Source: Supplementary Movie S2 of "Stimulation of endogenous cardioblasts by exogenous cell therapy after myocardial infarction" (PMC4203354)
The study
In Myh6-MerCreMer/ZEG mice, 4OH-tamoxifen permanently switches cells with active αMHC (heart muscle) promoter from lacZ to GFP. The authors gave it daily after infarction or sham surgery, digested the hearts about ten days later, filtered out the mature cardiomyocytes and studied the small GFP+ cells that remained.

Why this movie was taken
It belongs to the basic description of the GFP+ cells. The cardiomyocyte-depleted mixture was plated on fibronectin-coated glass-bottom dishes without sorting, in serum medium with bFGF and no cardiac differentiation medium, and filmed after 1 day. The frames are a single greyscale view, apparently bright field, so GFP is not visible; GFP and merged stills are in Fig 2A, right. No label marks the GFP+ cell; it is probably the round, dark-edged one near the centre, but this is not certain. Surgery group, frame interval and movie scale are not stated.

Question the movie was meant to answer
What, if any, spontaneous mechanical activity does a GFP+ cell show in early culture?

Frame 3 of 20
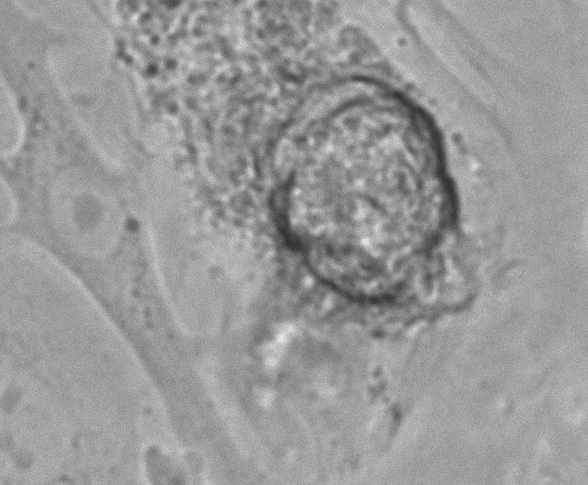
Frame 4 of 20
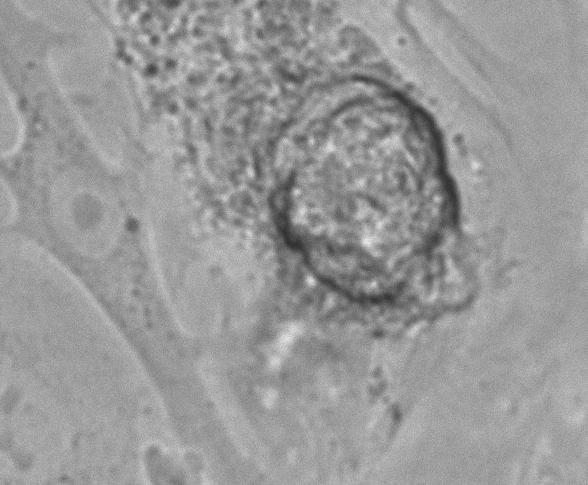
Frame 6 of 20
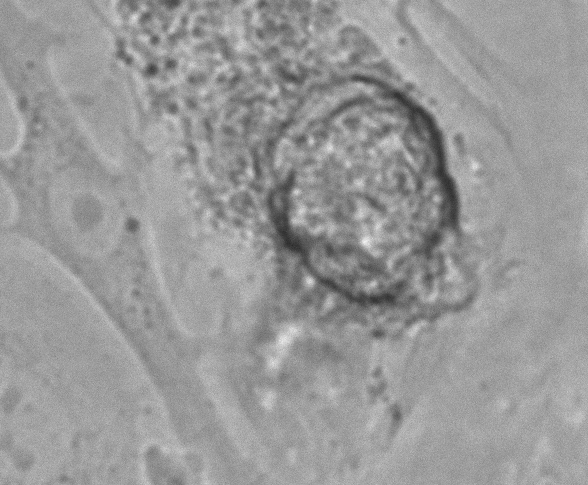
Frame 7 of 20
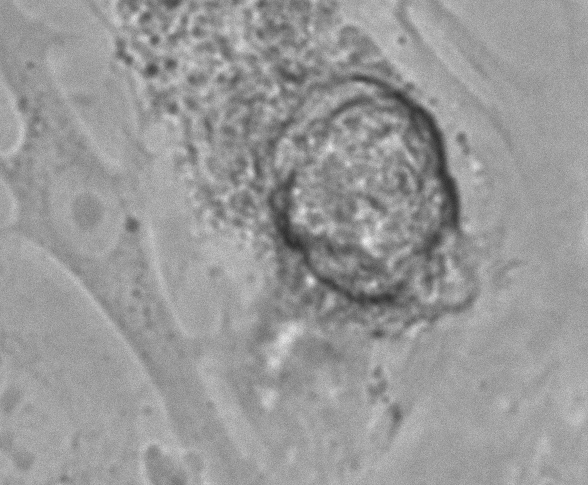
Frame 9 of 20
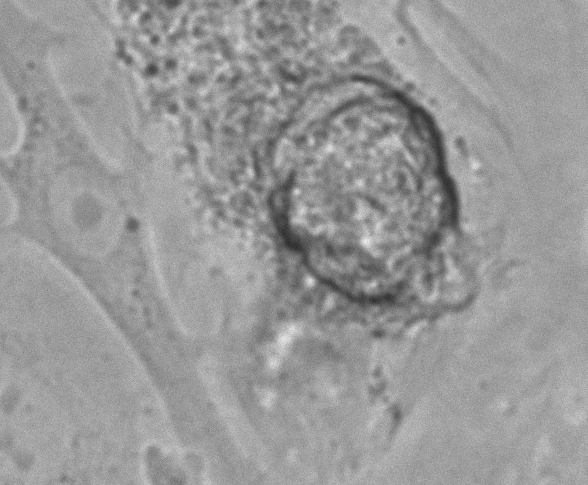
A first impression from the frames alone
Two reversible movements with different spatial patterns in one small contractile system. Seen (notes' measurements): at frames 3 and 14 the thin cytoplasm moves most and the top of the cell least. At frames 6 and 9 the thick body rocks toward the granular neighbour while the thin layer does not lead. Each movement recovers by the next sampled frame, and the neighbours stay still. Inference: there may be two separate force sources, such as two poorly coupled myofibril patches with separate local calcium releases, or a contractile foot plus a contractile body. Alternatively, one propagating contraction may be caught at two phases. Established: calcium release can be local and unsynchronised in immature or damaged myocytes. The displacements are about one pixel or less at contact-sheet size, so they need confirmation on the original file.

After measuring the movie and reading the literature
Weak cell twitches beside a loose outer clump
A small round heart cell twitches weakly four times in a 20-frame movie while a bright clump on its edge, outside the green signal in the paper's still, wobbles throughout, and the movie is too short and slow to show whether one or two contracting parts are at work.

First, what cannot be decided: whether this cell has one contractile pattern or two. The test that would settle it needs fast GFP and calcium imaging of the same cell. The test possible here finds no second body pattern, but it would detect halving of the upper-right motion in only 19% of trials.

The movie shows one rounded cell, about 16-18 um by the Fig 2A scale bar, on a quiet bed of flat cells. The first reader saw movement led by thin cytoplasm (frames 3, 14) and rocking of the body (frames 6, 9).

All four events are real. The left body jumps left 0.5-0.9 pixel, against 0.02-0.04 pixel tracking noise, while the granular neighbour hardly moves. Against ordinary frame-to-frame variation the whole body stands out at z 2.9 to 5.2, frame 14 being the weakest. Difference images show the body alone at 6 and 9, and lower-left body with bright patch at 3 and faintly at 14.

The foot-led pattern holds in one of its two events. Frame 3 (2.86 pixel) exceeds all 16 non-event frames; frame 14 (1.06) is exceeded in 3 of 16. The patch wanders throughout, without memory from frame to frame. In Fig 2A, right, green covers the body and an upper-left crescent, and the patch lies outside it, resembling refractile blebs. A loose clump, sometimes tugged, is the simplest inference. Two facts go against it: simple drag does not explain frame 3, and Supp Fig S6 shows a GFP+ cell whose margin also lies outside the green overlay, so the patch could still be cell.

Within the body one pattern holds 90% of event energy away from drifting debris. A hand-picked contrast favoured the reader (0.35 against 0.67; p 0.002 after drag correction), but counting the choice of direction it is p 0.08-0.29. One contraction sampled at different phases would also produce it. Movie S1 has one event and the MPEGs repeat the same frames, so nothing replicates.

The paper reports weak spontaneous contractions in 7 of 66 cells and, where I looked, analyses no motion (Fig 2A, S1, S2, S5, S6, legends). The nearest opened paper describes beating cells of a myocyte-depleted mouse fraction that pull attached membrane along; non-uniform beating is known in iPSC cardiomyocytes. What remains new is sub-pixel numbers for one cell. Odds: weak twitch with loose clump 55%, one contraction at different phases 25%, two force sources 15%, rocking 5%.

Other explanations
(1) One propagating or locally started contraction caught at different phases, about 25%. For: events last about one frame, so phases are undersampled; the lower-left moves in 4 of 4 events. Against: nothing decisive; no lead or lag found (r 0.49 at lag 0, near 0 at +/-1). It cannot be separated from the best explanation.
(2) Two force sources (foot plus body, or two myofibril patches), about 15%. For: frame 3; the hand-picked contrast. Against: only 1 event is foot-led, frame 14 is within foot wander, the contrast is not significant once direction choice is counted. Not excluded: the mode test would usually miss a partial second pattern.
(3) Rocking by fluid or stage, about 5%. Against: neighbour still, same direction in 4 of 4 events. For: debris also jumps about 0.9 px at frame 6, but not at 9, and equally without events.
(4) Tracking noise, drift or compression: excluded as the cause of the body events.

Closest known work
Nearest: PMC9313223 (opened, keyword passages): atypically shaped cardiomyocytes from the cardiomyocyte-removed fraction of mouse ventricle, about 10 um when isolated, beat spontaneously and 'pull the cell membrane along while beating' when other cells are attached. Same: small beating cell from a depleted fraction moving attached material. Differs: beats after days of growth; no displacement maps. Left as new: only sub-pixel numbers for one cell.
PMC3984432 (opened, keyword passages): video displacement of single iPSC cardiomyocytes, non-uniform beating with no main axis. Differs: human iPSC, dense sampling.
PMC13574337 (opened, keyword passages): stochastic beat-to-beat sarcomere heterogeneity in iPSC cardiomyocytes; whole-myofibril contraction stays smooth.
PMC4203354 (source, opened): same cell, contractions reported, no motion analysis.
Not opened (search hits): PMC5264617, PMC5852542.

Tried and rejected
Raw frame differences: too noisy. SVD of residual images: mixes foot wander with body motion. Windowed optical flow: spurious vectors in smooth areas. Second mode over all body tiles: depends on tiles beside debris. Hand-picked regions: p 0.00015-0.002 withdrawn as evidence after the selection-corrected test. Lagged body-foot correlation: no lead or lag. Alternative event pairings gave smaller contrasts (0.54 v 0.51; 0.60 v 0.47), so the reader's pairing is the largest. My earlier reading of the null mode test as evidence against two patterns was rejected for low power.

